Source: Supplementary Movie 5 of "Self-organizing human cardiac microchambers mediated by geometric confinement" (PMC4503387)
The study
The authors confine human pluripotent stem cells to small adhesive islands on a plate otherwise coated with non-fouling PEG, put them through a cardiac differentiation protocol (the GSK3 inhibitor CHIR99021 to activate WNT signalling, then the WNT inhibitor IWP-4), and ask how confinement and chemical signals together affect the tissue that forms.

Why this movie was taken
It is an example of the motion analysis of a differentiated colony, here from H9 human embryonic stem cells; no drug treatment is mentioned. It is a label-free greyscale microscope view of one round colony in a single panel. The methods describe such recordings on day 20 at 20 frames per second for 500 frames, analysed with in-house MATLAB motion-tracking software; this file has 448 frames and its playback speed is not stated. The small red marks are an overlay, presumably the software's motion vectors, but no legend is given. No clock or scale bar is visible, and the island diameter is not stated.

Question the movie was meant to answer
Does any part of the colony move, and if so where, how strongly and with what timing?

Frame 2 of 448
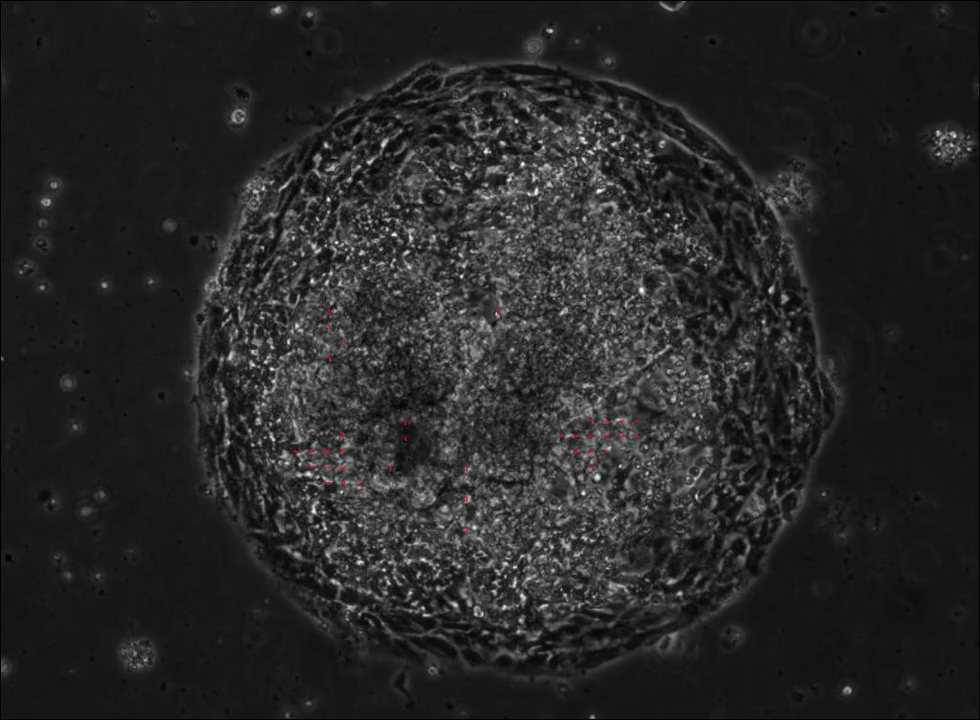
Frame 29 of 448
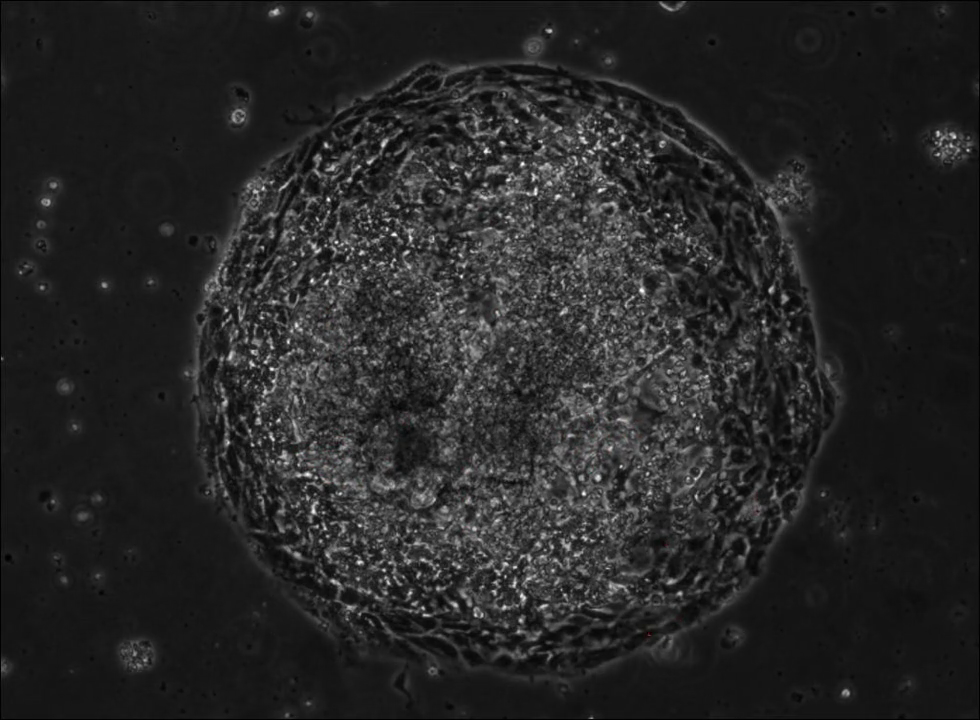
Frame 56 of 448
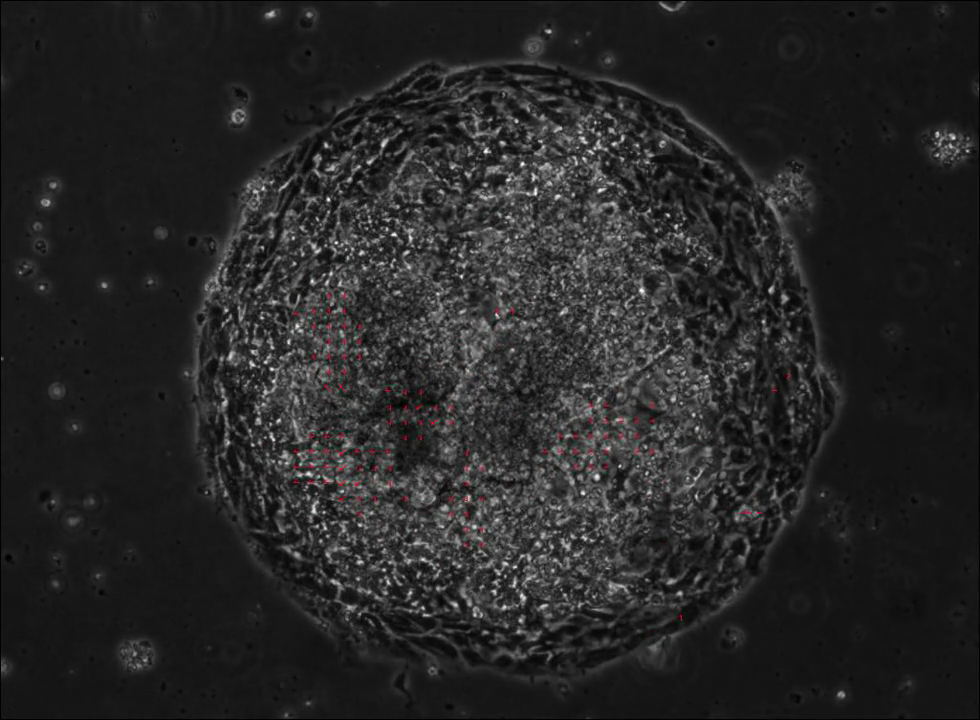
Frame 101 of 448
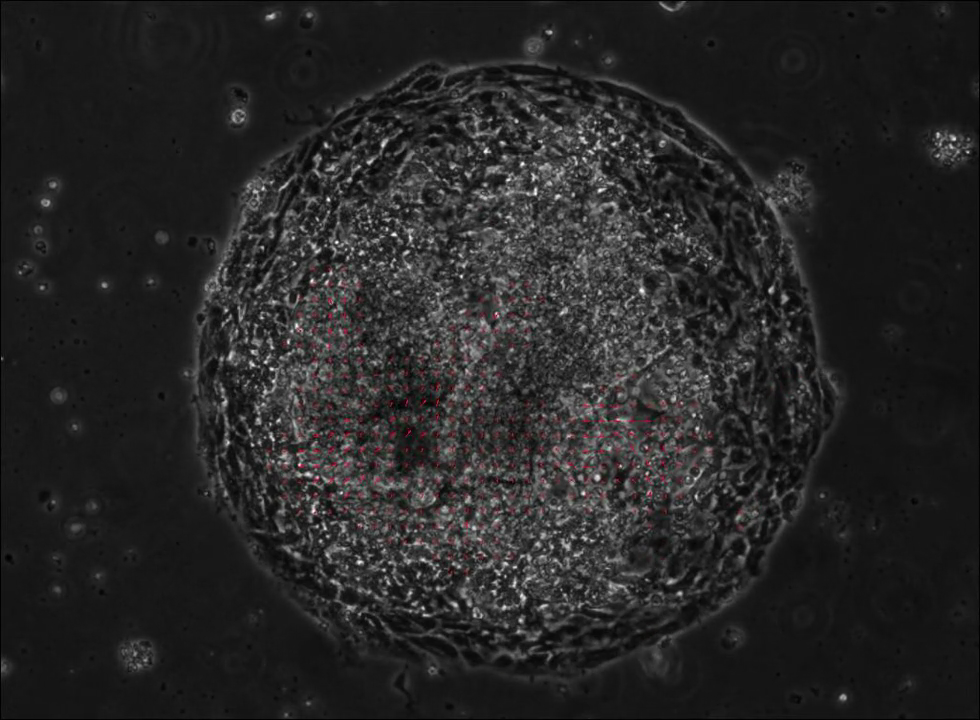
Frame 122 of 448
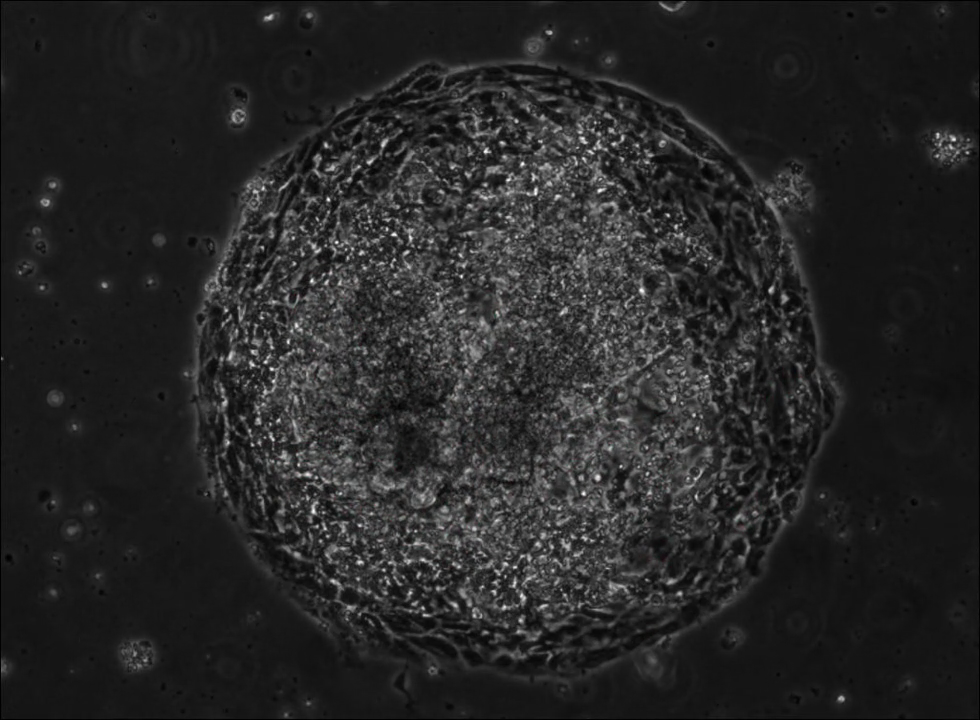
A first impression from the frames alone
The upper patch fires in a recovery-dependent pattern resembling 2:1 conduction block with one Wenckebach-like 3:2 sequence. The recorded timings show more order than 'intermittent'. The main region starts at about 46, 100, 154, 211, 266, 322, 377 and 434; the patch starts at 109, 174, 275 and 387. It was also contracted at the opening, and from its later twitches that onset would be near frame -2. After a skipped beat the patch had about 90-100 frames to recover, and it answers the next main beat after about 8-9 frames (beats 2, 5, 7). After a beat it did answer, it had only about 37-48 frames, and it either answers very late (19 frames, beat 3) or fails (beats 1, 4, 6). Beats 2-3-4 therefore run short delay, long delay, block; the rest alternate. All patch intervals (about 111, 65, 101, 112) exceed the main cycle of 55. In established cardiac electrophysiology, a delay that depends on recovery and grows before block is typical of a weakly coupled pathway with slow recovery of excitability. It favours a conditional connection over a free-running second pacemaker, although a pacemaker modulated by the main region could imitate it. Beat 8 is undecided: the movie ends 14 frames after its onset, too early to exclude a 19-frame delay. The timings come from the frame-by-frame notes; conduction itself is inferred.

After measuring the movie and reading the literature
Small heart-tissue patch skips alternate beats
In one lab-grown human heart-muscle island, a small separate patch twitched after 4 of 8 beats of the main region, three times about a quarter of a second late and once much later, and these few events do not show that recovery time decides when it follows.

What was not tested comes first. Motion cannot show conduction; no voltage, calcium, pacing or uncoupling data exist, and there is one colony with four full patch twitches. The one internal test that the Wenckebach idea could be given came out against it.

The colony has a large region that contracts regularly and a smaller muscle patch near the top that does not always join in. I tracked displacement with the red overlay masked. Every third file frame is a duplicate, leaving 298 real frames, 50 ms each if the Methods rate applies.

The first reader's timings hold. The main region beats eight times, every 37.0 raw frames (1.85 s). The patch twitches after 4 of 8 beats (2, 3, 5, 7), by 1.1-1.2 pixels, and stays still (0.05 pixel or less) on the other four, the last with only nine frames of follow-up. Its lobes move in different directions, so it is not simply dragged along.

Delays are 5.0, 12.4, 5.5 and 5.4 frames. The repeated short delay suggests a link to the main region, but the chance of it in an unlinked oscillator is 0.1-2.7%, or 0.9-8% without the estimated opening twitch, depending on assumed jitter. That is suggestive, and chosen after seeing the data.

Recovery time does not sort the outcomes as claimed. Beat 3, answered late, came 31.1 frames after the last patch twitch; beats 1 and 6, both blocked, came after 32.1 and 31.4. Beat 3 also followed the shortest main interval. Either the patch sits at threshold, or the late twitch was spontaneous. One short-long-block sequence cannot establish Wenckebach behaviour. A slow pacemaker near 2:1 remains open. A mechanical trigger also remains, though the tug reaching the patch is equal on answered and unanswered beats.

The delay is large for conduction. Over roughly 0.1 mm (scale), hESC-derived sheets at about 35 mm/s would take milliseconds. A poor junction would be needed; this is inferred. Rat muscle spheroids separated by fibroblasts show step delays of about 100 ms and block in 9 of 35, so the kind is known. New is only an alternating response in this human island.

Supplementary Fig. 11A maps motion at the patch without timing, and the text passages read do not mention skipped beats. The same skip test flags 47 of 369 windows here, 1 of 559 in the WTC colony and 6 of 1452 in the embryoid body, the last read as artefact of dark pixels. The regional every-second-beat pattern in this colony is real; the Wenckebach label should be dropped until the tissue is paced and mapped.

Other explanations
1. Slow patch pacemaker, 2:1 phase-locked, modulated, or by chance near two main cycles (about 35%). For: 3 of 4 patch intervals (68, 74, 75; one estimated) are near two cycles (74); the beat-3 twitch comes 0.62 s after main onset, when main displacement has mostly decayed, so it could be spontaneous; the low-jitter null reaches 8%. Against: the short-delay phase is regained right after the 43-frame interval. Not excluded.
2. Mechanical triggering by pull or relaxation of the main region (about 10%). For: the 5-frame delay falls near the start of main relaxation. Against as the selector: the tug reaching the patch is the same on answered and unanswered beats (0.09 v 0.09, 0.22 v 0.23, 0.38 v 0.38 px), and main amplitude and duration do not separate them. It could still be the trigger if the patch needs recovery.
3. Passive dragging: rejected. The patch stays still on 4 of 8 main beats of normal size and its lobes move in different directions.
4. Overlay, drift, debris, duplicated frames or focus: rejected. Overlay masked, frames deduplicated, 62 adjoining windows agree.
5. True 3:2 Wenckebach within 2:1 (about 15%, included in the best reading): the list short delay, long delay, block occurs once (1 of 1 sequence) and is not supported by the recovery comparison.
The remaining 5% is left for something not listed.

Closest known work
Nearest, opened: PMC5929561. Rat cardiomyocyte spheroids separated by a cardiac fibroblast spheroid: action potentials cross with a step delay of about 102 ms (5.9 ms through muscle) in 26 of 35 tissues and are blocked in 9 of 35. Same: long delay, and failure, between muscle masses. Differs: rat, assembled, voltage-mapped, block reported per tissue; no beat-by-beat 2:1 in the passages read. Left as new: an alternating response in an undesigned human island, one colony, motion only.
Others opened: PMC7210299, delays between hiPSC-CM clusters transferred after day 20, no 2:1 pattern in the passages read; PMC4585316, slow mouse strands, no block, but block expected with myofibroblasts; PMC5339708, conduction about 35 mm/s at day 18; PMC8178324, touching hES clusters synchronise 1:1; PMC6524945, nothing relevant.
Opening lines only: PMC11604727, Luciani group beating in frog heart, the classical phenomenon.
Ten title-and-abstract searches found no 2:1 or Wenckebach report in a micropatterned human cardiac island.

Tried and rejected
Overlay counts as event detector: catch the strong twitches but almost miss frames 173-174 (4 red pixels). Median-filter baseline: distorted both ends, replaced by a fit to resting frames. First chance estimates of 0.0002 (uniform phase) and 0.003 (one jitter setting) in a check were too favourable; a check gives 0.1-8%. Direction of activation in the patch: onset differences mostly under one frame, too coarse at 50 ms. Larger lag of the weak tail at (660, 300) in beats 2 and 3: small motion, no claim. Delay-recovery curve: four measured delays and mixed outcomes near 31 frames. Apparent skips in movie 1: near-black corner, artefact.

